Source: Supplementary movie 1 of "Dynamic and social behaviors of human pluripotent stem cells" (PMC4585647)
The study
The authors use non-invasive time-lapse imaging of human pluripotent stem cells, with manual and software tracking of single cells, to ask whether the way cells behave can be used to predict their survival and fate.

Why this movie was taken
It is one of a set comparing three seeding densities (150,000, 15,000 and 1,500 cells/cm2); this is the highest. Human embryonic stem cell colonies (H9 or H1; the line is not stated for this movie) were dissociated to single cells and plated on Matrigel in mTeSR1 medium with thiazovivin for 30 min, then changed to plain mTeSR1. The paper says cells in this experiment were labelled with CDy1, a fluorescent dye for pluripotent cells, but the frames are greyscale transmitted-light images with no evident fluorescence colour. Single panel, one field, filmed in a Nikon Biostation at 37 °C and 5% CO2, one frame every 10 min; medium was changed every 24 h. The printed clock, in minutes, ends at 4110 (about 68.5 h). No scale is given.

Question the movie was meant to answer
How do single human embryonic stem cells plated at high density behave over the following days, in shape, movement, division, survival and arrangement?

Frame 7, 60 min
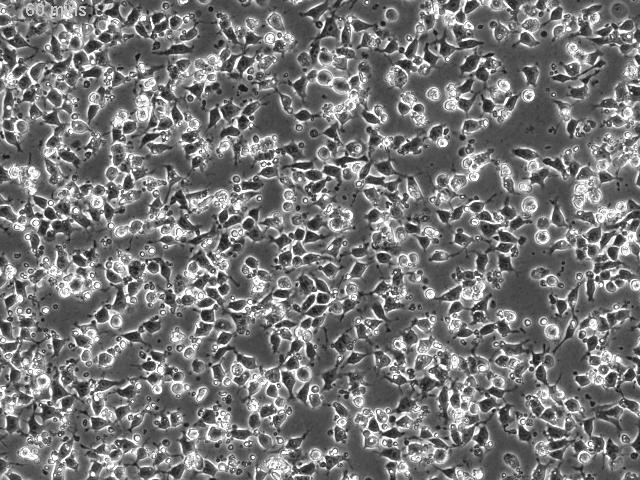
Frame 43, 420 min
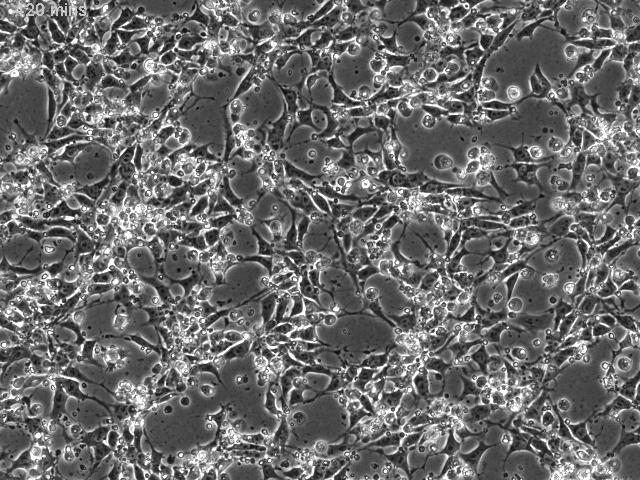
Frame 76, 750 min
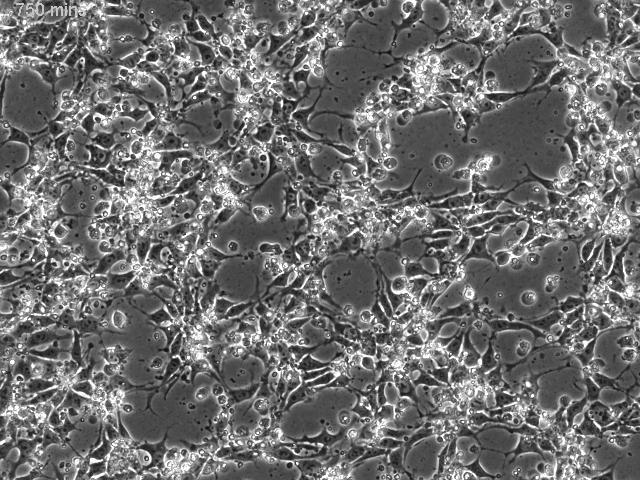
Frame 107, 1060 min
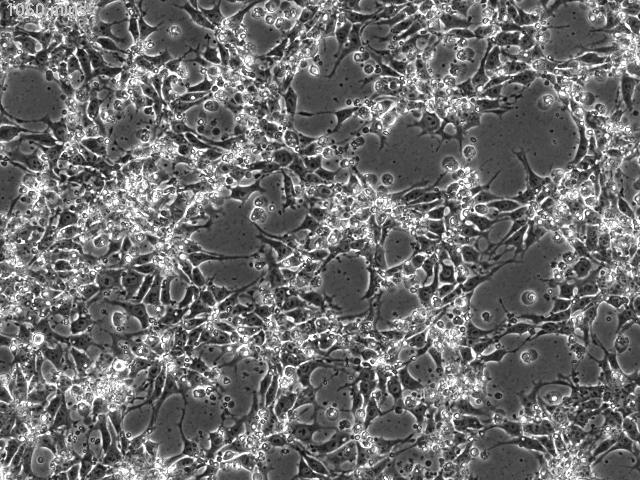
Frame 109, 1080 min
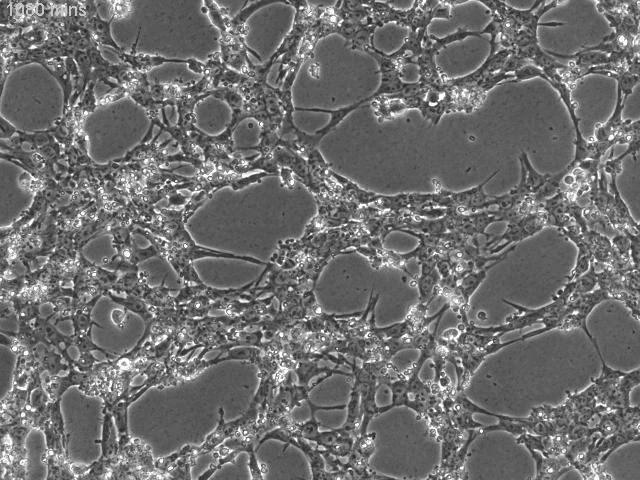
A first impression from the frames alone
The spread, long-tailed state lasts about 18 h and ends within 10–20 min of the first visible wash. Seen: from 60 to 1060 min the cells stay spindly, individually outlined and long-tailed. By 1080, right after loose material clears at about 1070, they are pressed into smooth bands and many thin processes are gone. By 1130 the network has retracted into islands. Established: ROCK inhibition in pluripotent cells gives spread, long-tailed cells, and its removal restores actomyosin contraction and colony compaction. Inference: the cells may still have been under thiazovivin until this wash, although the protocol says it was removed after 30 min. If so, early behaviour at this density partly reports the drug rather than crowding alone. A true feeding, pH or flow response is the main alternative. This affects how the three-density comparison is read.

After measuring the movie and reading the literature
Stem-cell sheet collapses at its first wash
In one densely plated dish, human stem cells stayed stretched and separately outlined for almost 18 hours and then pulled together into islands within about two hours of the first visible wash; a leftover contraction-blocking drug is a plausible but untested cause.

Two limits come first. The drug account cannot be tested in these films, and the collapse did not clearly repeat: 0 of 3 other density movies show it at their first visible wash.

The event itself is real, in one field. High-density cells start round, spread within the first hour, then spend nearly 18 hours stretched and separately outlined while slowly gathering into a holed network. Covered area is steady near 0.91-0.92 until 1060 min. At 1070 loose debris is swept away; by 1080 cells lie in smooth-edged bands; by 1130 strands have snapped and area is 0.48, reaching 0.40 at 1190. Much of the loss follows debris clearance, and the same landmarks persist, so neither debris loss alone nor a splice explains it. The change starts within 10-20 minutes; retraction takes one to two hours.

It follows 1 of 3 washes in this dish. Those at 2450 and 4030 min give no equal collapse, but the cells are by then compact colonies, and a mask drop at 2450 leaves a small contraction possible.

Other densities are mixed. In movie 2, smooth spread cells at 40 min are blebbing over most of the crop at 50 min, with no wash seen; its wash at 730 min leaves flat colonies in place, apart from a brief fall in measured area. This could be early return of contractility, cause unknown. In movie 4a, 2 of 5 groups round up or bleb around the wash, 1 had rounded before and 2 stay elongated. In movie 3a the few cells are spindly before and after their wash. Spindly shape alone therefore does not show drug.

Residual thiazovivin until first perfusion is my leading account, at about 50%. Undrugged cells of this kind bleb after plating in the same instrument and ROCK-inhibited cells look stringy; removing a ROCK inhibitor returns separate embryonic stem cells to coherent groups. Against it stands the stated exchange after 30 minutes. A response to fresh medium, or mechanical release by flow in the only dish with a continuous network, remains open.

The paper shows the islands but I found no discussion of the transition. Its '24h' high-density panel matches the film at about 20 h by eye, after the collapse, and the text calls high-density cells compact. The biology is of a known kind; what remains is a caution about this one movie. A first feed with and without inhibitor, after verified early washout, would decide.

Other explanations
1. Fresh-medium response (pH, osmolarity, serum-factor or lipid activation of Rho) in a crowded, spent dish: about 27%. For: exact coincidence with the wash; the densest dish is the only clear case (1 of 4 density movies). Against: no equal collapse at 2450 or 4030 with more cells, but those cells are already in compact colonies, so the control is weak. 2. Flow or loss of bridging debris releasing a tensed network: about 17%. For: holes enlarge and strands snap after debris clears; only this movie has a continuous network to collapse. Against: retraction lasts about 2 h and outlines fuse across the whole field. 3. Crowding-driven contact maturation coinciding by chance: about 5%; area was steady for hours and changed in one frame. 4. Optical, focus or splice artefact: about 1%; landmarks persist and the new state lasts. Rivals 1 and 2 can act together with drug removal.

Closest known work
Nearest: PMC2500174 (opened, passages). Mouse ES cells grown in Y-27632 then freed of it were filmed; individual cells regained multicellular contact, described as gradual; human ES cells regained morphology after replating without inhibitor. Same: reversible individual-to-coherent switch. Different: deliberate removal, mainly mouse. What is left as new is only a fast, field-wide collapse of one dense human network at a wash, with drug state unknown. PMC6414319 (opened, passages): myosin-driven blebbing of hESC on Matrigel in a BioStation, subsiding within about an hour; ROCKi cells 'stringy'. No washout found in the passages read. PMC5292706 (opened, no relevant passage). PMC2820554 (abstract only): Y-27632 makes mouse ES cells grow as individuals at both seeding densities.

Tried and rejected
Splice, drift or focus: rejected by landmark continuity and sub-2-px shifts. Debris clearance alone: rejected. Measurements that went against or failed: fine-texture bleb index in movie 2 barely changed (0.1058 to 0.1074) although blebbing is obvious by eye, so that change rests on inspection only. Bright-spot matching in movie 2 showed nothing unusual at 40-50 min (0.33 against 0.36-0.40) but fell to 0.12 at the known 730 min wash: no equally strong wash at 40-50 min, gentle exchange not excluded. Object areas in movie 2 also fell at the 730 min wash (two largest 17,316 and 15,153 to 12,202 and 11,253 px, back to 15,975 and 14,304 by 770 min), so 'uncontracted' there is by eye and brief shrinkage or attached-cell loss is possible. In movie 4a spot persistence already fell at 1290-1300 min (0.22), one frame before the obvious wash. Movie 4a's second disturbance (frame 268) was not examined. Literature searches gave no direct match; a limited search.

